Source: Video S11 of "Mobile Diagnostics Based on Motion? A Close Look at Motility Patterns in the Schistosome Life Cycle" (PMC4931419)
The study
The authors ask whether the way a parasite moves, measured by computer vision in videos from simple microscopes and mobile phones, could help identify it. They analyse schistosome life stages and two harmless model organisms.

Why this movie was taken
Paramecium, a ciliated protozoan, is a stand-in for the swimming schistosome larva (miracidium). Untreated, unlabelled organisms from an aquarium shop swim in water (100-mL sample in a glass jar), filmed with an iPhone 4S fitted with a 4× objective. Flashlight dark-field illumination shows organisms bright on black. This single-panel version carries the computer tracking: moving objects are separated from the background and followed with a Kalman filter. Coloured lines are computed tracks and numbers are track IDs; colours apparently only distinguish tracks, and small crosses probably mark tracked positions (not explained). The file has 541 frames. No clock or scale bar; frame interval and scale are not given for this movie.

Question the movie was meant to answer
What paths do individual Paramecium follow as they swim, and can they be tracked automatically from phone video?

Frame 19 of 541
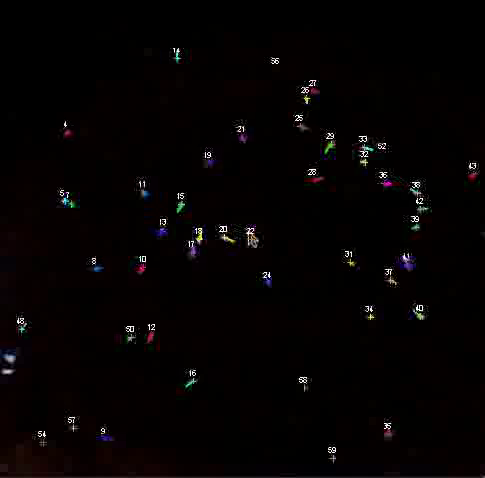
Each bright speck is probably a single Paramecium, a free-swimming ciliate that drives itself with thousands of beating cilia. In Paramecium generally, the cilia beat in coordinated metachronal waves and slightly obliquely, so the cell rolls about its long axis and advances along a helix. At this size viscosity dominates, and a cell stops almost as soon as its cilia do, so its path is a direct record of ciliary activity. Known work also shows that bumping an obstacle with the front end depolarises the membrane. Voltage-gated calcium channels in the cilia then open, and the calcium that enters reverses the beat, so the cell backs up, turns and sets off in a new direction (PMC8208649). The experiment asks whether phone video can capture such paths cell by cell; cilia, body rotation and calcium are all below what it can show.

Here roughly forty cells are scattered singly through the water, with a few close neighbours (5 and 7, 26 and 27) but no dense aggregate; 22 is the screen's arrow pointer, not a cell. Short tracks pointing in different directions, such as those of 16, 20, 28 and 29, suggest that cells are already swimming without a shared heading, which argues against simple drift. Cells 8, 24 and 43 have barely moved although they were already detected when the film opened, so they are slow, resting or swimming in depth rather than newly detected.

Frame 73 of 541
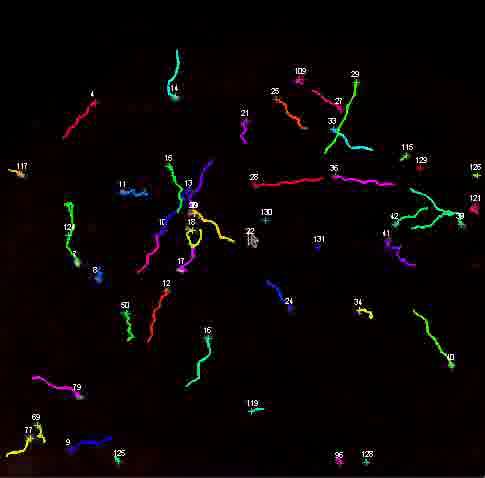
Most cells are now cruising: ciliary beating stays biased toward forward propulsion, so cells such as 4, 12, 28, 29, 36 and 40 extend fairly straight paths step by step. Neighbours diverge and cross (29 and 33), which strengthens the case for self-propulsion over drift. Small wiggles along many paths fit helical swimming seen in projection, though position jitter could look the same.

The cells differ in activity. Cells 4 and 24, which had almost no path before, have travelled on, but 24 covers only about half as much ground as the fastest cruisers, so its propulsion is weaker or partly in depth. Cell 33 veers and keeps going, probably through a mild change in beat direction, with no visible backing up.

Tracks 17 and 18 meet head-on and both appear to turn back. The untracked version of the same recording (Video S10) shows two specks merging and leaving along the two original lines, so the cells most likely swam past each other and exchanged numbers. Tracks 38 and 39 converge and then run together, but there too the two cells cross at about frame 58 and separate, each roughly on its old heading; the tracker kept both numbers on a compromise path.

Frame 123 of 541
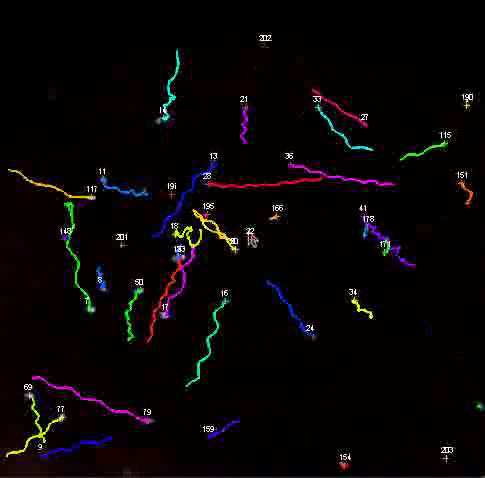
Forward swimming still dominates: cells 7, 13, 16, 24, 28, 36, 79 and 117 keep adding to gently wavy paths, so their ciliary beat is probably staying in its forward mode with only slight steering. Cells 12 and 17 come close from opposite directions, and 17 curves as they pass, yet neither backs up. They may have passed at different depths, or touched too weakly to trigger reversal.

Cell 20 makes the clearest turn so far. It slows almost to a stop beside 19, about one body length away, then swings through nearly 180° and swims off along its incoming path. In the untracked version (Video S10) the two specks stay separate while 19 swims on, so this is a real about-turn, not an exchange of identities. It fits a calcium-driven avoiding reaction, although contact and any brief backing up are unresolved.

Cell 14 hooks aside, lingers briefly, then heads back toward its old direction and runs into 15 coming the other way. Track 15 ends there because the two cells overlap.

The cells of 38 and 39 have already gone separate ways, so the numbers that stay together until the edge follow only one of them. Track 29 also vanishes in the dark margin, which shows lost detection, not death.

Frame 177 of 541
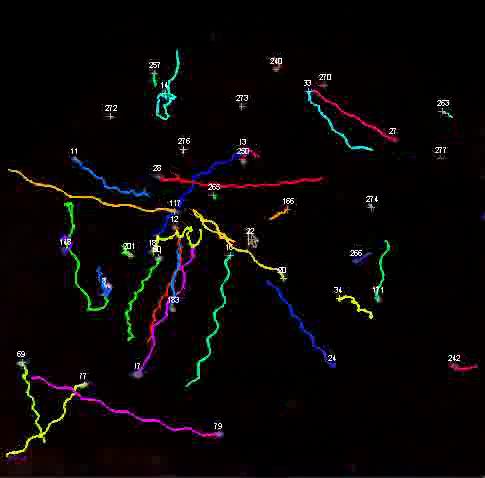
Propulsion stays steady in the cruising cells, while others now steer sharply. Cells 117 and 79 gain nearly equal steps and swing from side to side with a regular rhythm, once every 22–24 frames; 24, at under half their pace, swings about every 27. Such regularity is hard to get from position jitter and is what a helix seen in projection would give. Cell 33 advances much less; its beat may have slowed, or it may be swimming partly in depth, which a flat projection hides.

Cell 14 has now turned back and closed a small loop. It reversed while overlapping with 15, and both cells left in 15's direction, 15 as the new track 257, so one of them must have turned. An avoiding reaction on meeting would fit. Cell 7 makes a wide U-turn and reaches 8. Neither 14 nor 7 visibly backs up first, so graded steering through the ciliary beat is possible, though a brief reversal could be missed.

Track 183 starts beside 12 and heads back down 12's incoming path while 12 goes on. It is most likely cell 19, which was already swimming that way: in the untracked version (Video S10) the two cells slip past each other and keep their headings. Cell 20 swims steadily away from its about-turn.

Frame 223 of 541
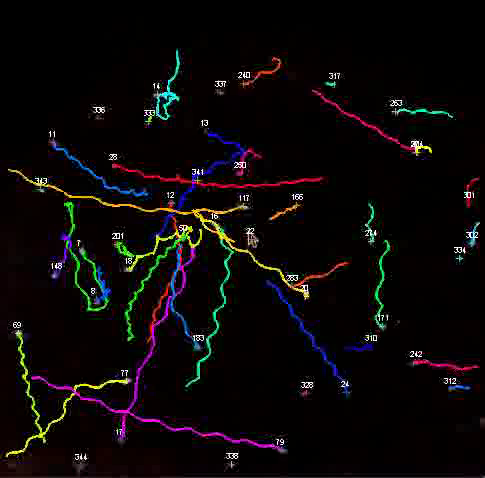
Forward ciliary beating still carries most cells at a constant pace: 117, 79 and 17 gain similar lengths of path, and 117 passes close to 12 without deflecting. Cell 17 also crosses the line 79 swam earlier without turning, so nothing suggests it responds to where another cell has been.

Cell 13 and the oncoming cell first tracked as 36, now 250, meet and then part. In the untracked version (Video S10) one speck most likely keeps straight on along 36's heading and now carries number 13. The turn then belongs to the original 13, which swings through more than a right angle, slows and lingers as 250. That makes this a good candidate for an avoiding reaction, though no backing up is visible and contact is uncertain. Cell 7, in contrast, completes its U-turn and swims on past 8, which keeps winding locally.

Cell 20 slows progressively and almost stalls before 283 nears its path, so contact with 283 did not start the slowing. Its beat may have weakened, or it turned into depth.

Track 33 vanishes, but its cell can still be seen in the untracked version creeping on along its course at under a third of 117's pace. Its slow swimming was real; only detection failed.

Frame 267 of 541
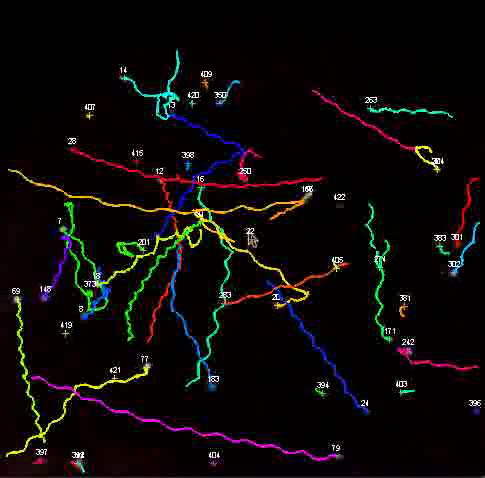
Several cells that had been winding or nearly stationary now swim off along new headings, so turning in place gives way to forward ciliary propulsion. Cell 14 leaves its tangle on a nearly straight course. Cell 20, which had almost stalled, hooks round and heads partly back. That weakens my idea of a fading beat: its slowing probably led into a turn. In Paramecium generally, a weak stimulus can redirect the cell without backing up, because the calcium signal is graded (PMC8208649), and this path would fit. Cell 283 was close by as 20 turned, but held its own course and pace, so contact remains unproven.

Cells 13, 28, 79 and 283 cruise steadily, showing that these turns are individual events rather than a shared water movement. Cell 7 also swims on after its U-turn.

Cell 242 is the best new candidate for an avoiding reaction. It slows as it meets 310, which swims straight at it, and between about frames 250 and 262 its heading swings through more than a right angle while the two overlap. Cell 171 stays about two body lengths away, so it is not the partner. Cell 117 reaches 166, but their overlap leaves the outcome open. Track 17 is lost near the edge, probably by swimming out of view.

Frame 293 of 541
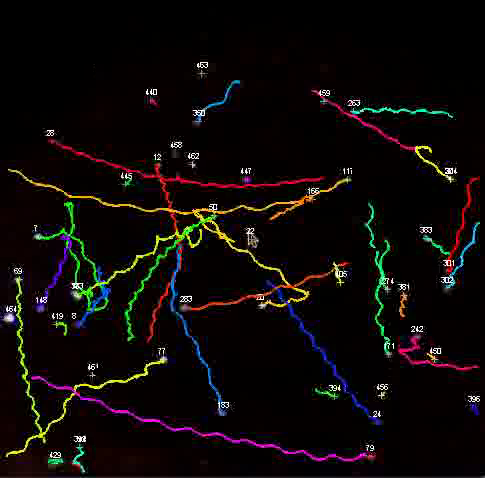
Cell 242 now completes what looks like the turn of an avoiding reaction. It separates from 310 and leaves at a sharply different angle, partly back toward where it came from, while 310, picked up again as 450, goes on along its old line. Both depart the same way after arriving from opposite sides, so one of them must have turned even if the tracker mixed them. A brief, calcium-driven change in ciliary beat followed by renewed forward beating would fit, but neither contact nor backing up is resolved. Cell 171 continues slowly along its old line.

Cell 117 swims straight past 166, probably at a different depth. The bright 117 emerges from their overlap on its old heading while the much fainter 166 stays behind, and their difference in brightness argues against swapped identities.

Forward propulsion persists in 79, 183 and 283, whereas 20 creeps after its turn, as if its beat has not returned to full cruising. Cell 7 bends onto a new heading without any visible close neighbour, so it may have turned spontaneously. Tracks 13, 14 and 16 disappear inside the field although their cells swim on in the untracked version (Video S10), so detection failed. Cell 250 lingers where it turned and is re-labelled 447. A bright cell, 464, enters at the edge.

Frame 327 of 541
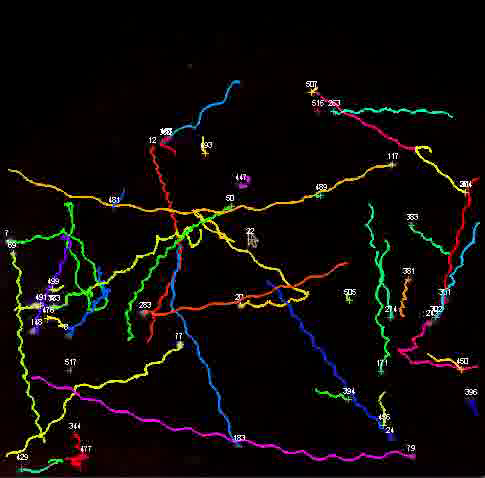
Cruising and turned cells keep their headings, as expected if ciliary beating has settled back into its forward mode. Cell 242 continues along the line it took after its sharp turn, so the change was a lasting reorientation, as after an avoiding reaction. It now meets 302 coming the other way; their overlap leaves the outcome open. Cells 79, 117, 183 and 283 advance by similar amounts. Cell 20 covers roughly half 283's distance, so it is swimming, but still below full cruising.

The bright cell 464 is probably re-labelled 491; it swims inward across 69's earlier path and closes on 148. Several cells now lie close together there. In other work Paramecium gathers in slightly acidic, CO2-rich water, but these cells approach from different directions and chance crossing is enough to explain it.

Cell 166 was probably picked up again as 489, nearly still. Cell 28 is lost inside the field. The jagged, star-shaped path beside 477 belongs to 344 and looks more like jumping detection than swimming.

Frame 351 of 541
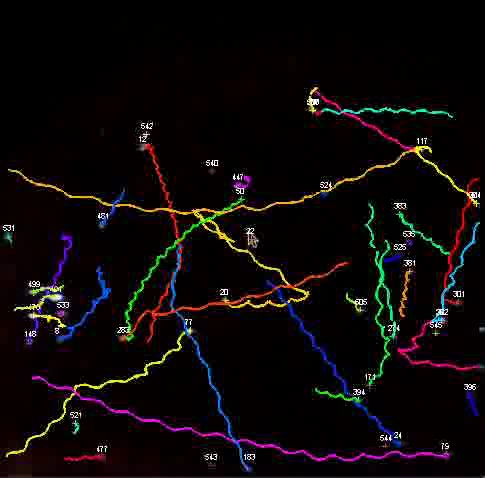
Forward ciliary propulsion carries the cells near 491 past one another, so the close grouping is loosening rather than building into an aggregate. The bright cell 491 keeps swimming inward while 499 and 476 move the opposite way, none visibly turning back. This favours chance crossing over gathering at a chemical cue.

Cells 79, 117 and 283 still cover similar distances, but 283 bends onto a steeper course with no visible close neighbour, probably graded, spontaneous steering. Cell 171 also veers after its long run. Cell 20 again covers only about half 283's distance, so its weaker propulsion has lasted, unless it is swimming partly in depth.

Cells 242 and 302 pass each other without reversal. Their numbers stay superimposed, but in the untracked version (Video S10) the cells have parted by about frame 343, 302 carrying on along its old line and 242 swimming away from it. Cells 263 and 507 converge on a third, slow cell and overlap, outcome open. Tracks 7 and 69 met at the edge and vanished: 7 swam out of view while 69 went on along the edge.

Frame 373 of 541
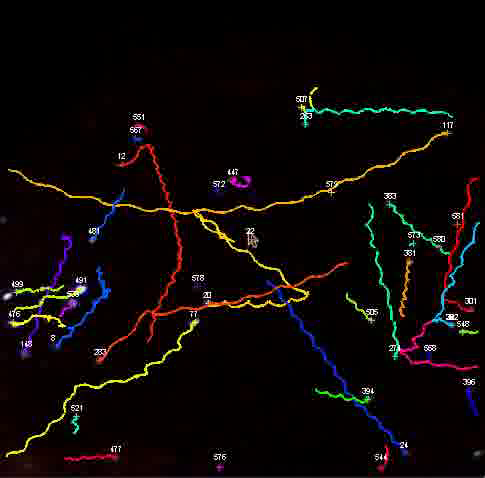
Most cells keep beating forward, and two encounters now resolve without any need for calcium-driven reversal. Cells 263 and 507 separate after a long overlap: track 263 leaves along 507's old heading, and 507 roughly along 263's. That is what two cells swimming straight past each other would give if the tracker swapped their identities, so turning on contact is not needed, though it remains possible.

Track 12 seems to turn sharply and swim partly back, but no cell does. In the untracked version (Video S10) three cells meet there: the one earlier tracked as 360 crosses the group without bending and carries number 12 away, while the real 12 and its neighbour, earlier 458, continue along their old lines as 567 and 551. Even this tight meeting triggered no visible reversal.

Cells 499 and 476 swim on toward the edge while 491 moves the other way, so that group keeps dispersing, further evidence for chance crossing. Cells 117 and 283 still match in pace, and 20 again covers about half as much, a persistent difference. Cell 242 swims on after passing 302, although both numbers still sit together. Track 79 ends at the edge, probably as the cell swims out of view.

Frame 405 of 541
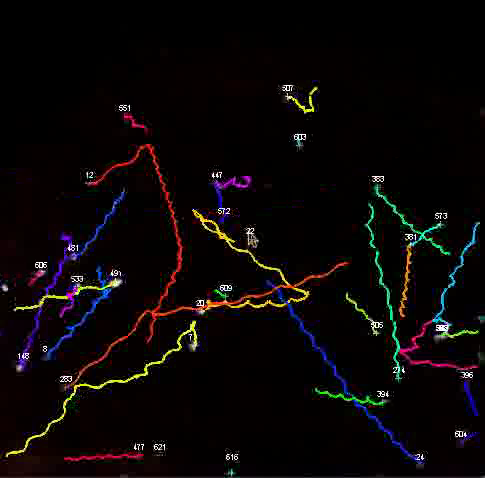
Most cells keep their cilia beating forward, but 77 now makes one of the clearest turns so far. It slows almost to a halt at about frame 370, at the end of a long run, then moves off sharply, partly back toward where it came from, and gathers speed until it swims faster than before. A calcium-driven change in beat would fit. Its nearest visible neighbour, 20, never came closer than nearly three body lengths, so the turn was probably spontaneous. The frames cannot show whether it swims backward or has turned to face its new heading.

Track 12 holds its course, as expected if it follows the cell that crossed straight through, and 551 moves off along the old line of that group, so all keep their forward beat after the encounter. Similarly, 507 keeps to 263's broad heading while 603, probably the cell that arrived as 507, keeps to the line it came on.

Cell 491 swims past 533 without turning. Cell 20 falls to about a quarter of 283's distance, so I should not call its half-pace steady. Cell 117 reaches the edge and probably exits.

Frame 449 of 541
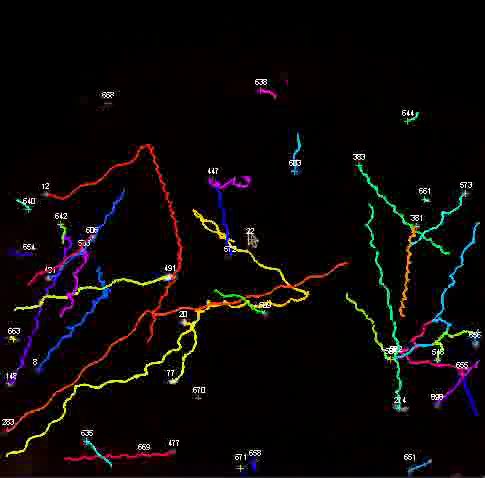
Forward ciliary beating still dominates, and encounters again resolve without a clear reversal. Cells 606 and 481 meet nearly head-on, overlap briefly, then separate along their original lines. Simple passing, perhaps at different depths, explains this best; two reversals with swapped identities would look the same. After a long overlap, the track carrying the superimposed numbers 242 and 302 leaves along 548's old heading while 548 turns down a different line, another probable swap. Cell 491 reaches the line track 12 drew earlier, without turning.

Cell 77 keeps to its new course, so its turn was a lasting reorientation. Cell 20 now creeps past the place where it happened, but only after 77 has left, so contact between them is not the cause. Cell 20 again covers about a quarter of 283's distance, consistent with weak propulsion or swimming partly in depth.

Track 394 meets 274 and is lost; 505 and the doubly numbered 242/302 now overlap, outcome open.

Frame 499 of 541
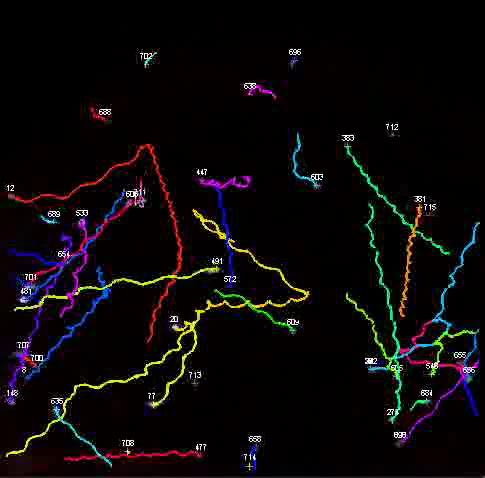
Most cells keep their cilia beating forward: 491 crosses the line track 12 drew earlier and holds its heading, while 383, 477, 609 and 635 add to fairly straight paths. Cell 603 instead bends from its old course onto a clearly different one, keeping its pace through the bend and slowing only afterwards. This is smooth steering through a change in ciliary beat, without visible backing up. A fainter cell without a number, visible in the untracked version (Video S10), had merged with it just before, so contact cannot be excluded as the trigger.

The overlap of 505 and the track numbered both 242 and 302 resolves with the latter moving on roughly along its incoming direction, while 505 barely advances. Passing at different depths fits; contact or swapped identities remain possible. Cell 20 nearly stalls again while 77 swims steadily away, so 20's propulsion is irregular unless it is moving in depth.

The screen pointer, labelled 22, is moved across the field and re-labelled 711 beside 606; this is not a cell, and 606 swims on unaffected.

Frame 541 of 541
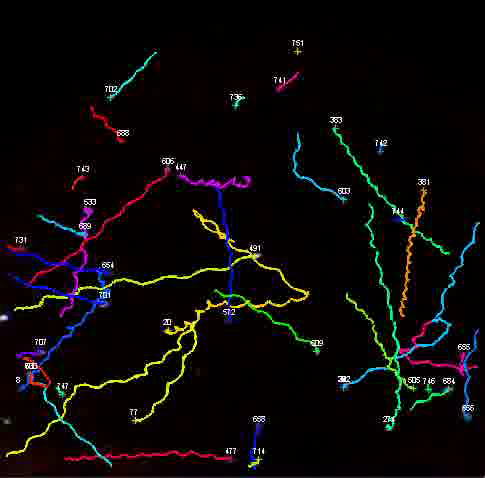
Forward ciliary propulsion still dominates as the movie ends: 606, 654, 701 and 702 run fairly straight, 701 covering well over 606's distance, while 20 only creeps. Cell 603 keeps its new course, so its bend was a lasting reorientation.

Cells 635 and 700 meet, and track 700 hooks sharply back. This looks like an avoiding reaction, but 747 then appears on 700's old heading while the hooked track follows roughly 635's, so two cells passing with mixed identities explains it better. Cell 505, which had barely advanced, leaves roughly along its incoming line, again favouring passing without reversal. Cell 481 still shines at the edge after its track ends, so a lost track need not mean a lost cell.

Overall, the cells make persistent, regularly wavy runs with occasional real turns. Most encounters end in simple passing; in other work, too, collisions between free-swimming Paramecium trigger few avoiding reactions, under 5% (PMC10206458). A few turns did come beside another cell, but contact, backing up and calcium-driven reversal remain unproven.

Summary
Paramecium swims with thousands of beating cilia. Viscosity stops a cell almost as soon as its beat stops, so its path records ciliary activity. Known work shows that calcium entering the cilia slows or reverses the beat and lets the cell reorient; neither cilia nor calcium is visible here.

At frame 19 about forty scattered cells were detected, and by frame 73 many were cruising on gently wavy paths in unrelated directions, so they were swimming rather than drifting. Cells 79 and 117 made long runs through frame 327. Turning punctuated the cruising: 20 swung round beside 19 at about frame 73, 14 looped by 177 after meeting 15, 242 turned sharply at about 250–262 on meeting 310, 77 at about 370, and 603 bent at about 450. Each then swam off on a new heading. Most encounters (17 and 18, 38 and 39, 242 and 302, 12 and 360, 606 and 481) were passing without reversal. The grouping around 491 at frame 327 dispersed by 373. Forward swimming still dominated at frame 541.

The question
The movie answers it partly. Individual paths are mostly persistent, regularly wavy runs, with occasional bends, loops and sharp turns. Frames 177 and 327 show the runs best (79, 117, 24); frame 405 shows 77's turn, and frame 541 that it lasted. Automatic tracking from phone video works for well-separated cells, some across most of the field.

It is unreliable when cells overlap. Comparison with the untracked version of the same recording (Video S10) shows numbers passing between cells, so that track 12's sharp turn (frame 373) never happened, and two numbers sharing one cell (242/302 after 343). Detections also drop out while the cell swims on, and the object tracked as 22 and 711 is the screen pointer. Without time and length scales, and with many repeated frames, absolute speeds and turning rates cannot be given.

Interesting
1. *Slow but steady swimmers.* From frame 177 on, 24 advanced at under half the pace of 79, 117 or 283; from 327 to 541, 381 was also slow and straight. They may be smaller cells, other ciliates, less active cells or cells swimming partly in depth. The difference is fairly sure, the cause unknown. Test: calibrated imaging in a shallow chamber, with size and species identified.

2. *Slowing before turning.* Cell 20 nearly stopped before both its turns (about frames 73 and 210), 242 slowed at about 246 and 77 at 370, whereas 603 bent without slowing. A graded calcium-driven change in beat could do this. Neighbours were close to 20 (first turn) and 242, but 77's nearest neighbour stayed nearly three body lengths off, so slowing turns need no contact. Confidence is fairly high for the sequence, low for the mechanism. Test: high-speed imaging of isolated cells, comparing wild type with calcium-channel mutants.

3. *Wavy paths.* The waves (16 at frame 177, 79 at 327, 381 at 541) are probably projected helices, a readout of oblique beating and body rotation. Steady swimmers with up to fourfold different speeds swing with similar periods (79, 117, 283 and 381 every 20–24 frames, 24 about every 27), and the cells do not swing together, which argues against jitter and camera shake. Confidence is moderate to high. Test: faster, time-stamped imaging, checking whether wave period matches body rotation.

